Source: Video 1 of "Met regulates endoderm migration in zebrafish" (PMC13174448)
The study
The authors use drugs, mutants and live imaging to ask what part, if any, the receptor tyrosine kinase Met plays in the behaviour of endodermal cells in zebrafish embryos during gastrulation.

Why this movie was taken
It compares live Tg(sox17:GFP) embryos given vehicle (1% DMSO) or the Met inhibitor INCB28060 from 3.5 hours post-fertilization (hpf). GFP, shown in white, labels endodermal cells; the line also labels dorsal forerunner cells. Imaging starts at 8.5 hpf and lasts about 1.5 h at 28.5°C. Frames are maximum projections of spinning disk confocal stacks (2 µm steps), one every 5 min. Lateral view, dorsal to the right; minutes are printed top left. The file opens with a title card reading DMSO; the INCB28060 embryo probably follows as a second sequence with the clock restarting, but this is inferred from the caption and frame count. No scale bar is visible in the frames checked.

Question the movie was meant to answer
How do the labelled cells move and where are they distributed over this period, and does this differ between vehicle and inhibitor?

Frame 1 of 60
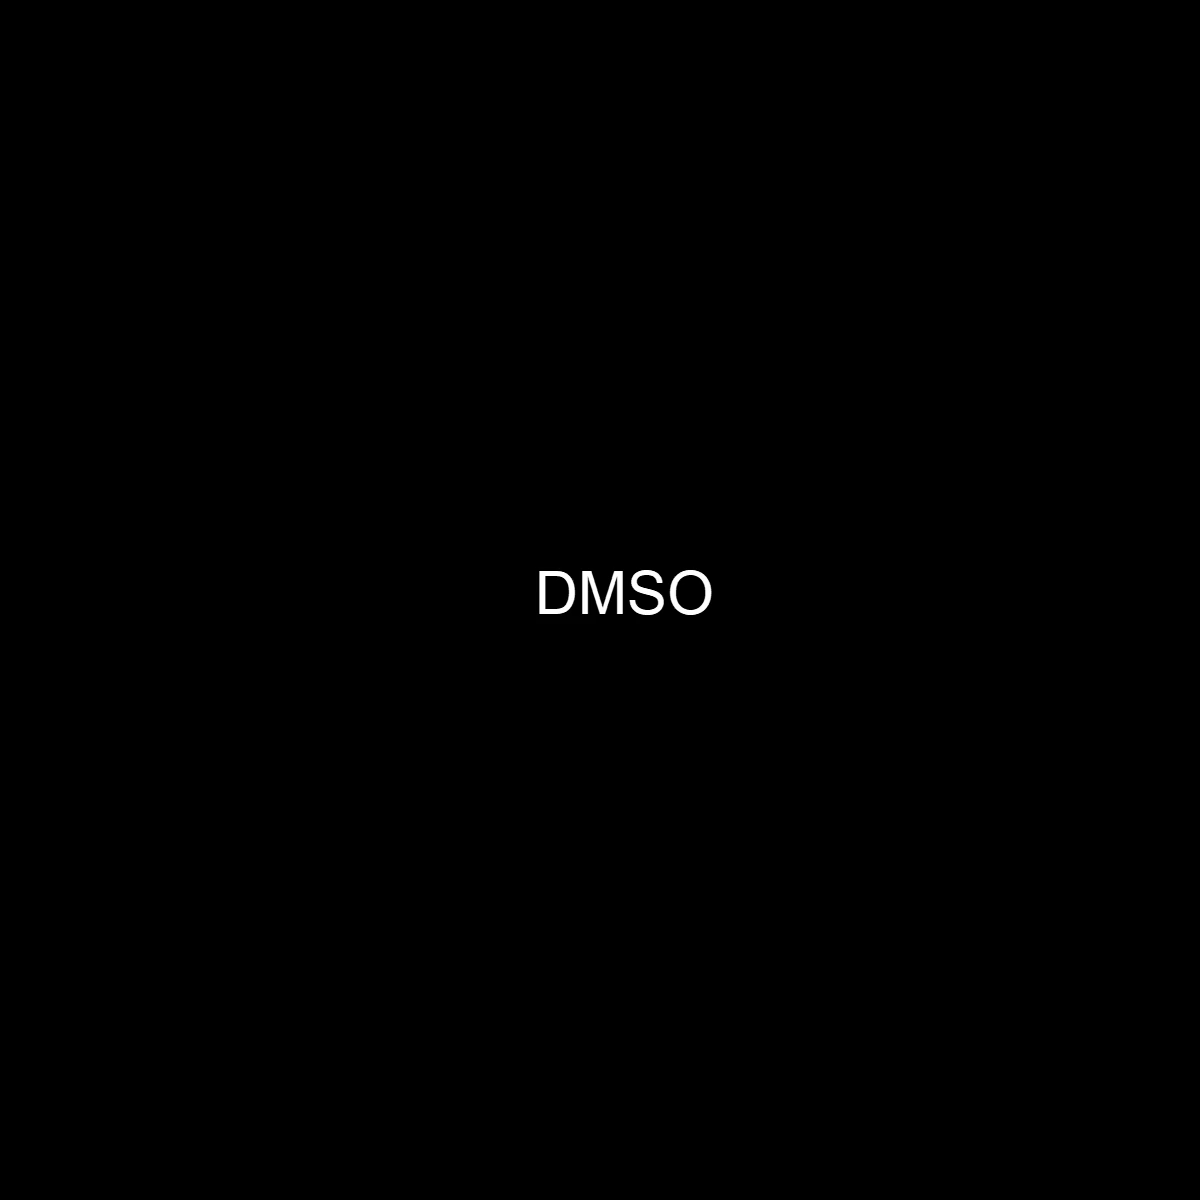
In the zebrafish gastrula, the endoderm begins as scattered single cells rather than a sheet. Earlier work shows that high Nodal signalling at the blastoderm margin induces Sox32, which switches on *sox17*. These cells then internalize and crawl between the yolk syncytial layer and mesoderm. They first disperse in a largely random walk, then, from mid-gastrulation, move more directionally toward the dorsal side [PMC5450312], where they help build the gut tube. Cxcl12b–Cxcr4a signalling couples them to the mesoderm, and epiboly carries tissue vegetally around them. The *sox17*:GFP reporter also marks dorsal forerunner cells, which travel at the dorsal margin and later form Kupffer's vesicle, and at least one such line glows ectopically in notochord [PMC13344959], so not every labelled cell is endoderm.

Met, the Hgf receptor, promotes motility and survival in other cell types, and *met* is switched on in zebrafish endoderm only after specification [PMC13344959]. INCB28060 blocks its kinase activity and is present here from 3.5 hpf, so a defect could reflect dispersal, cell number or survival as well as later migration. Recording from 8.5 hpf should catch the convergence phase.

This opening card reads only DMSO and shows no embryo, so the cells' state cannot yet be judged. The vehicle sequence should provide the baseline: labelled cells spread across the lateral flank, probably starting to drift dorsally.

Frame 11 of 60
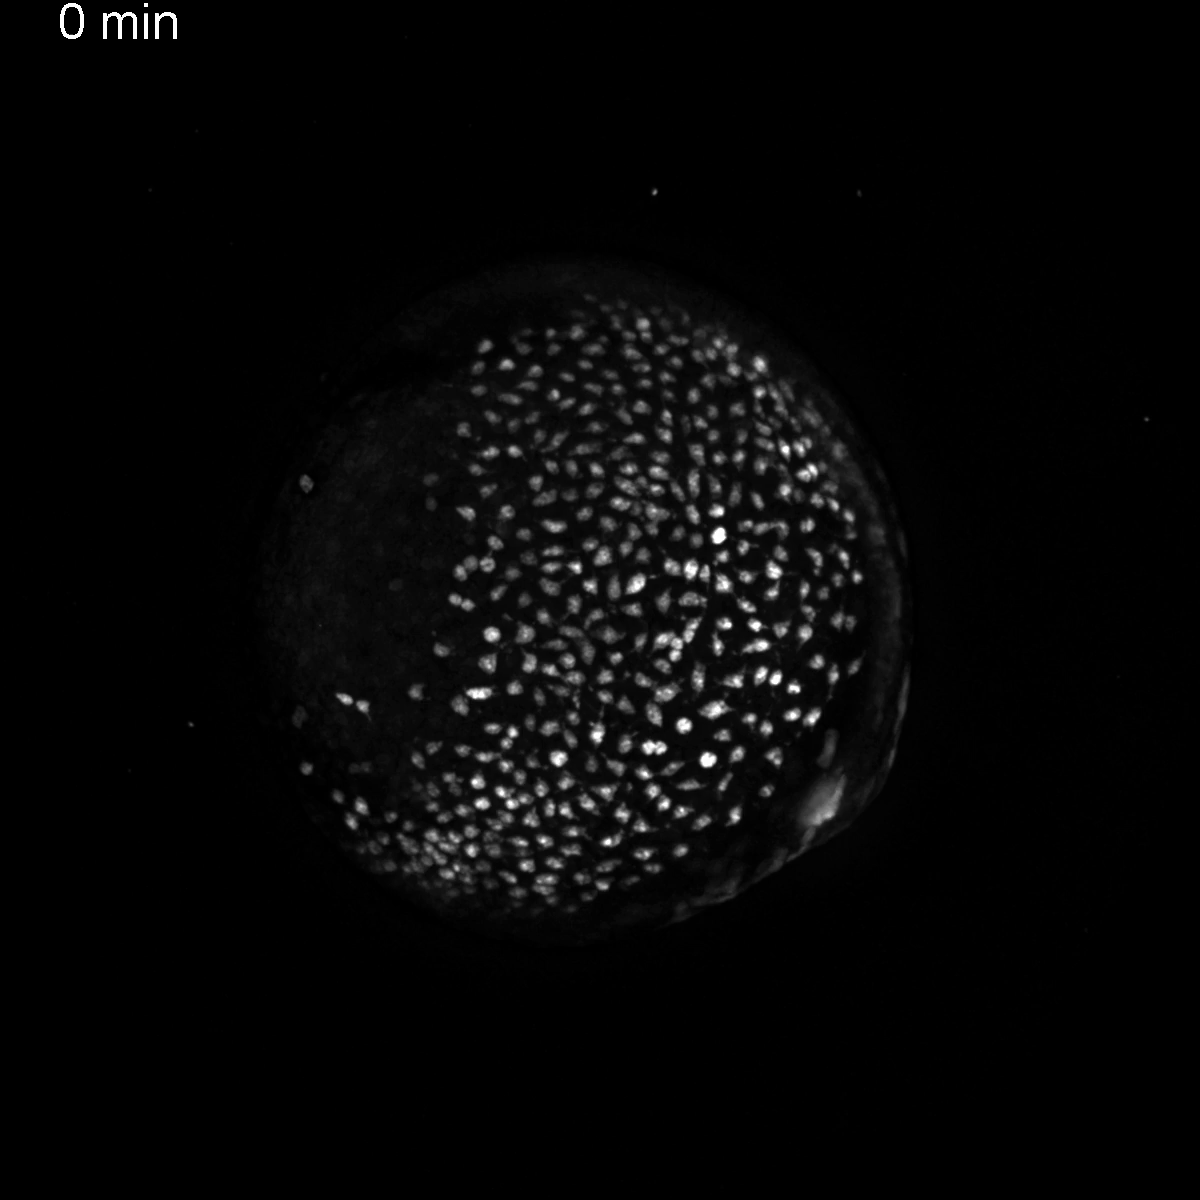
At 8.5 hpf the vehicle embryo's endoderm has already dispersed into a loose population of individual cells across the lateral and dorsolateral flank. Most *sox17*:GFP cells are separated by gaps, and many are angular or elongated with thin processes, some reaching toward neighbours, as expected of crawling mesenchymal cells that probe their surroundings. Their long axes show no single obvious alignment. A few bright, rounded cells and tight pairs are probably dividing or newly divided.

Density is uneven: cells crowd near the vegetal margin, while the ventral flank is almost empty apart from a few stragglers. That bias could reflect early dorsal convergence, weaker ventral Nodal induction or less ventral dispersal; one time point cannot separate these. The compact bright patch at the dorsal margin, set apart from the scattered cells, is probably the dorsal forerunner cluster. Direction and speed remain unknown until later frames.

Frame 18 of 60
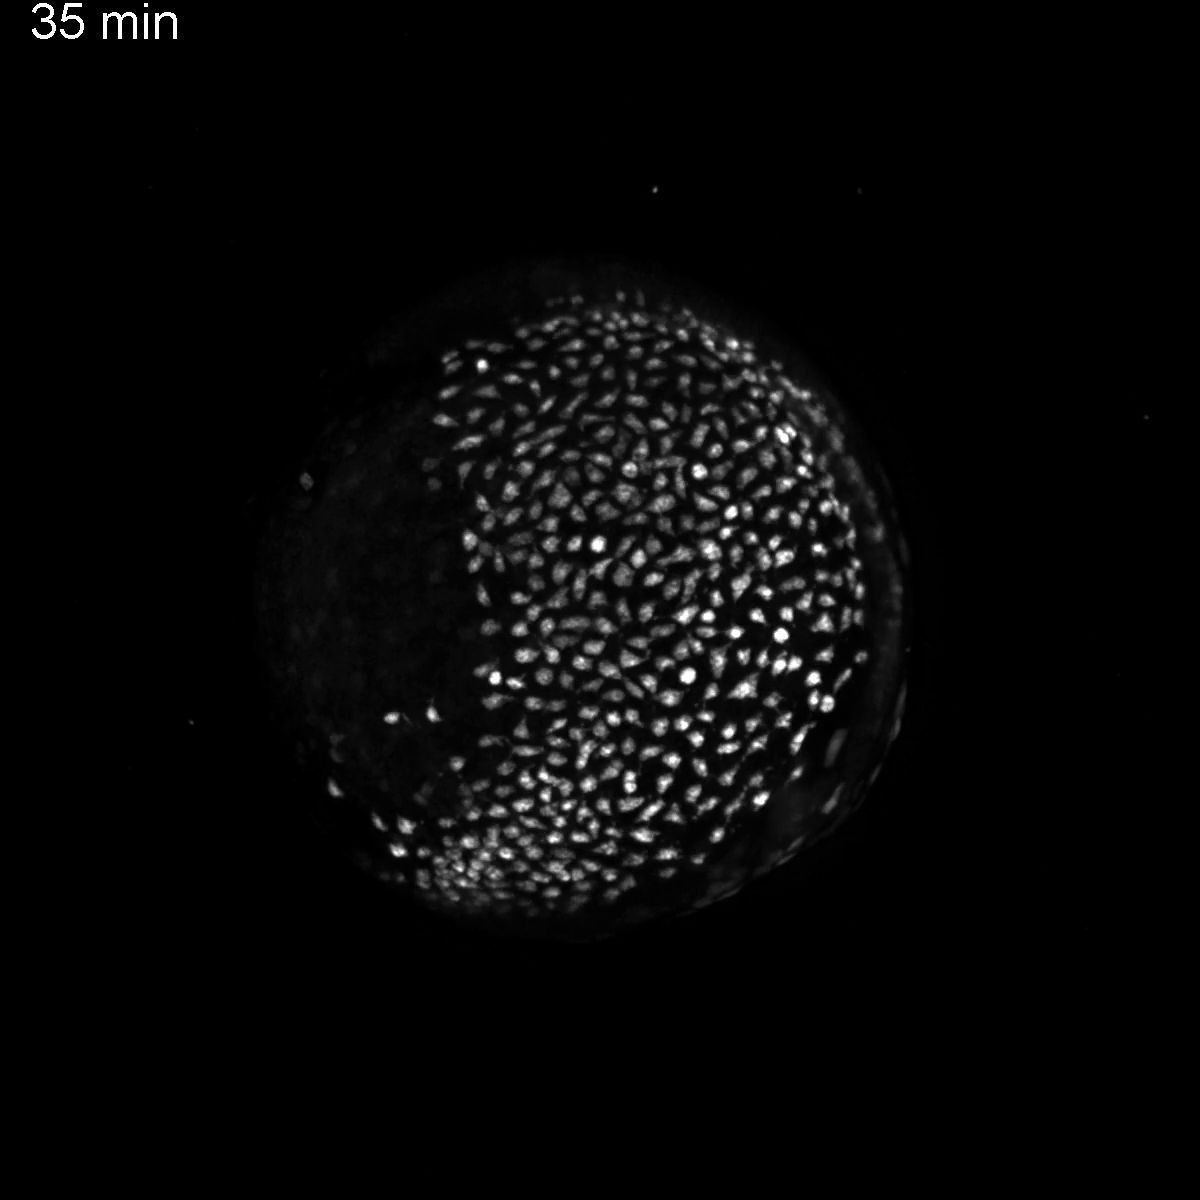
The endoderm is converging dorsally while its cells still behave as individuals. In the vegetal half of the vehicle embryo, the ventral stragglers and the ventral edge of the main population shift dorsally over 35 min, so the bare ventral flank widens there. Drift is fastest toward the vegetal margin, weaker at mid-flank, and slightly reversed nearer the animal pole, where the edge moves ventrally; anterior spreading, tissue flow or slight embryo rotation could contribute. Cells remain separate, with changing shapes and short processes, so they probably crawl actively while mesoderm movements also carry them.

Proliferation adds to the population: several bright, rounded cells split into tight pairs within one 5 min interval, which confirms the earlier guess that these were mitotic. The pairs then separate and dim toward the level of their neighbours.

The presumed forerunner cluster dims to about a third of its starting brightness within 25 min, but a faint, blurred glow persists and shifts vegetally along the dorsal margin. It has probably moved with the margin to a deeper position rather than lost its GFP, while thin, elongated superficial cells, perhaps enveloping layer, stay behind.

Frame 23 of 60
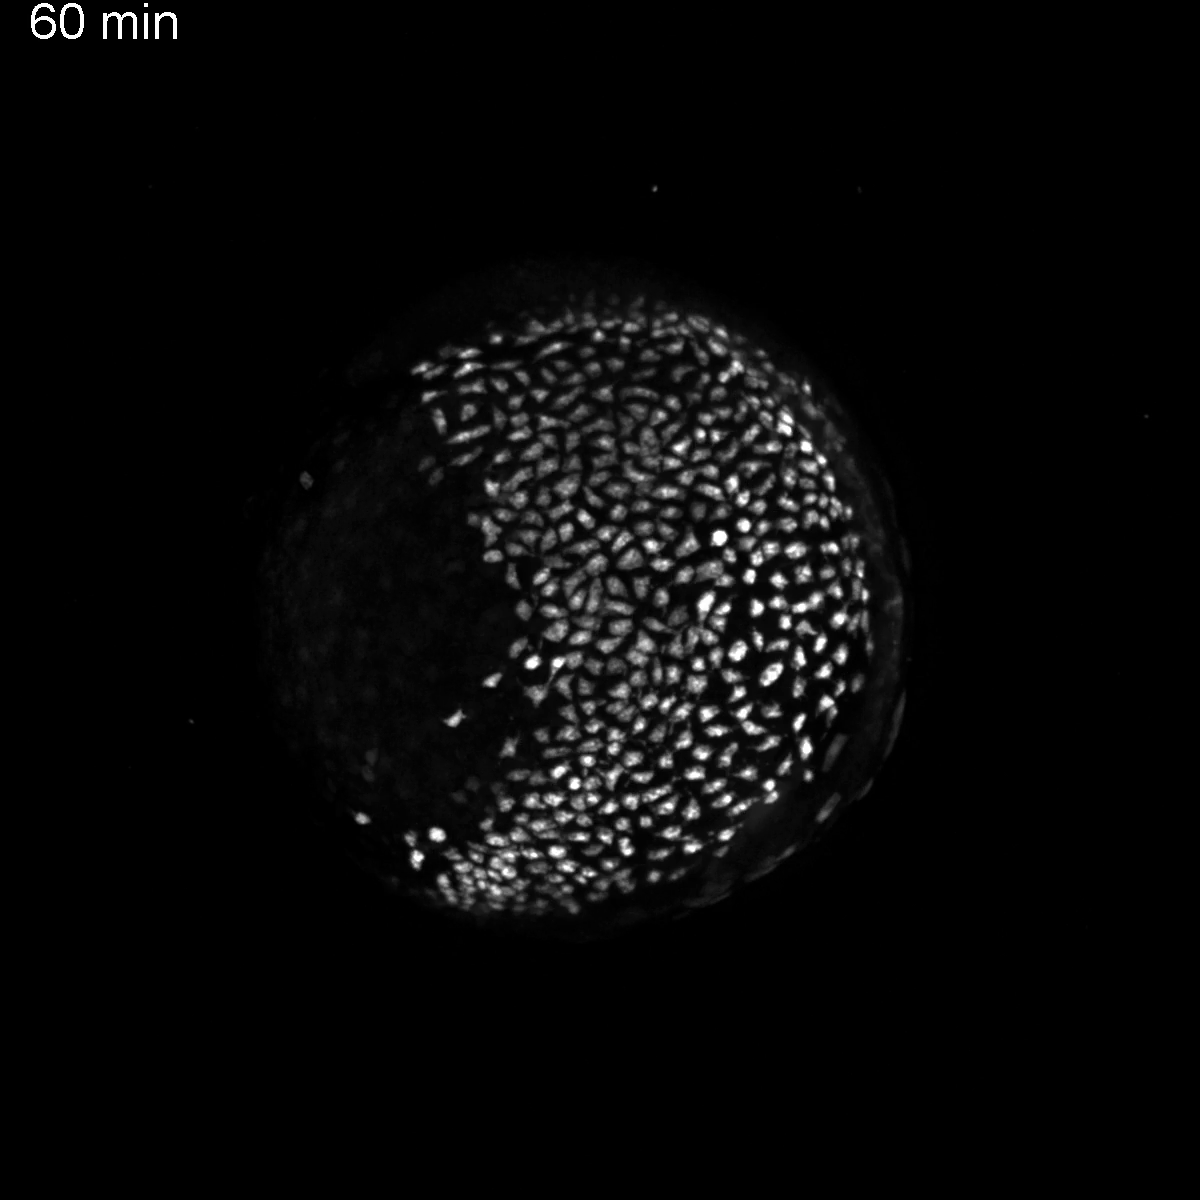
Dorsal convergence is speeding up and packs the endoderm more tightly. Two isolated ventral cells, followed throughout, advance dorsally and slightly toward the animal pole with little wandering, and their 5 min steps are longer than in the first 35 min, nearly twice as long for the rearmost. Cells of the vegetal mid-flank show the same trend, their dorsal drift having nearly doubled since 8.5 hpf. The cue, the cells' response to it or mesoderm flow has therefore strengthened. The main population's ventral edge retreats in the vegetal half, while its visible dorsal limit barely shifts. Gaps between mid-lateral cells narrow, and these cells look broader and more polygonal; they probably flatten as well as crowd, although they still show separate outlines and do not form a sheet. Dorsal cells stay brighter, with clearer gaps between them.

Stragglers at the vegetal margin move dorsally but also vegetally, while the edge near the animal pole still creeps ventrally. Convergence is thus probably combined with animal–vegetal extension and epiboly in the surrounding tissue, so crawling and passive carriage cannot be separated here. Division adds cells too: one rounded dorsolateral cell splits between 50 and 55 min.

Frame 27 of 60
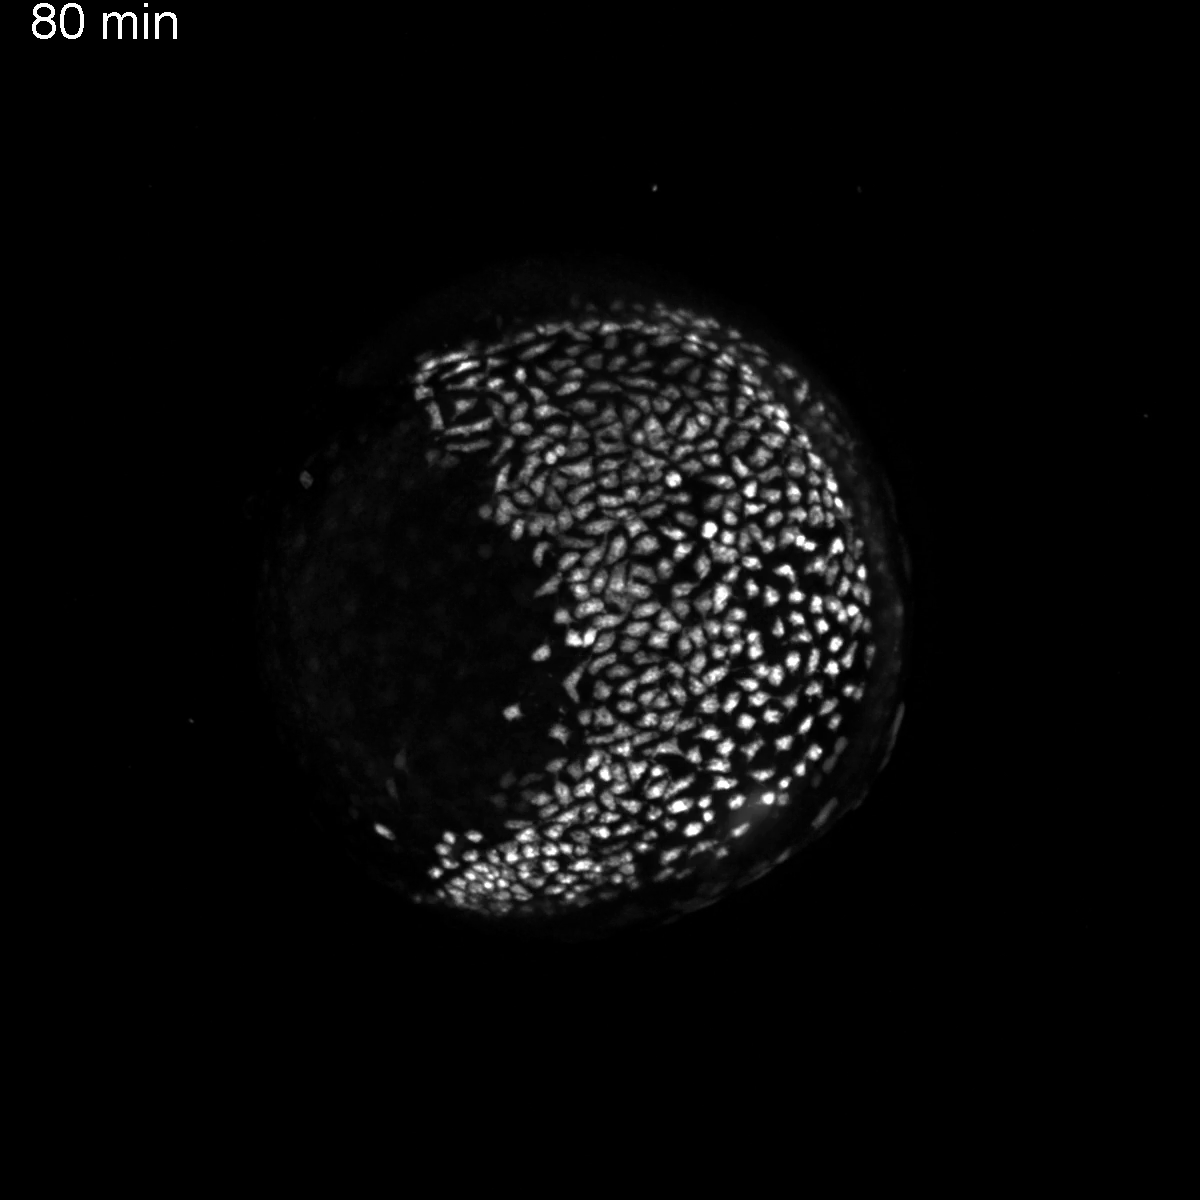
Dorsal convergence is still accelerating at about 9.5–9.8 hpf: the drift of vehicle cells in the vegetal mid-flank is now more than twice its starting rate. Three separate ventral cells each take long, nearly equal steps on almost straight paths, and the leading two partly close on the main population. Cells at the rear thus move slightly faster than the neighbours just ahead, which helps explain the mid-lateral packing. Such matched movement in cells without broad contacts suggests a shared guidance cue, carriage by converging mesoderm, or both.

The edge near the animal pole, which had been creeping ventrally, now barely moves, while the mid-lateral edge retreats dorsally and leaves a deepening indentation. Convergence remains weaker anteriorly, although cells just animal to mid-flank are now joining in. Many mid-lateral cells are elongated, mostly obliquely or mediolaterally, but they keep distinct outlines, and dorsolateral gaps persist.

Several rounded cells split into pairs, mostly dorsolaterally, so proliferation also contributes to local density alongside migration.

The presumed forerunner glow brightens again, farther vegetally than at the start and now beneath dorsal marginal endoderm. The cluster was therefore dim or deep, not lost.

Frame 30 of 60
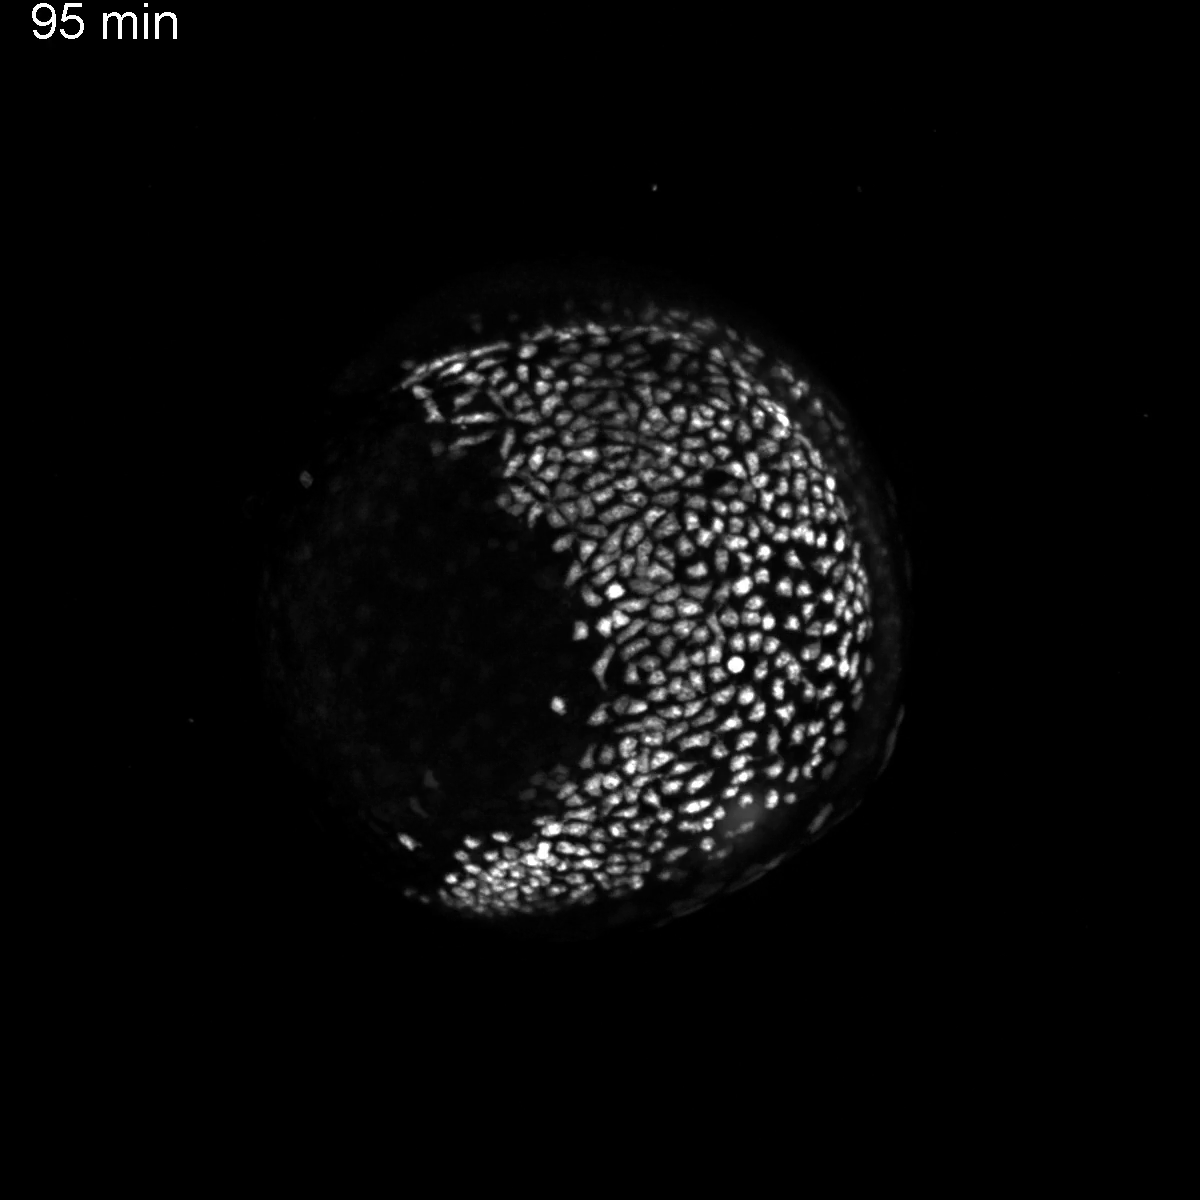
The vehicle endoderm is still converging dorsally at about 10.1 hpf, near the end of gastrulation, at about the highest rate of the record, so the cue or tissue flow driving it remains active. Fast convergence has also spread animally: cells just animal to mid-flank, which barely drifted at 8.5 hpf, now move dorsally almost as fast as those below them. The rearmost isolated cell covers slightly more ground than those ahead, and another has effectively joined the edge of the main population. A hooked edge cell keeps its elongated shape while moving dorsally and toward the animal pole, whereas stragglers at the vegetal margin still drift dorsally and vegetally. This divergence fits convergence combined with axial extension and epiboly in the surrounding tissue.

The animal-most border still does not converge, so the regional difference persists. Flank cells remain individually outlined despite packing. Proliferation continues: dorsolateral cells bright and rounded at 80 min give way to pairs, and another cell is round by 95 min, probably in mitosis but not yet split. The presumed forerunner glow stays visible beneath the dorsal marginal endoderm.

The baseline for the inhibitor is therefore accelerating, directed convergence of separate, dividing cells, strongest laterally and in the vegetal half.

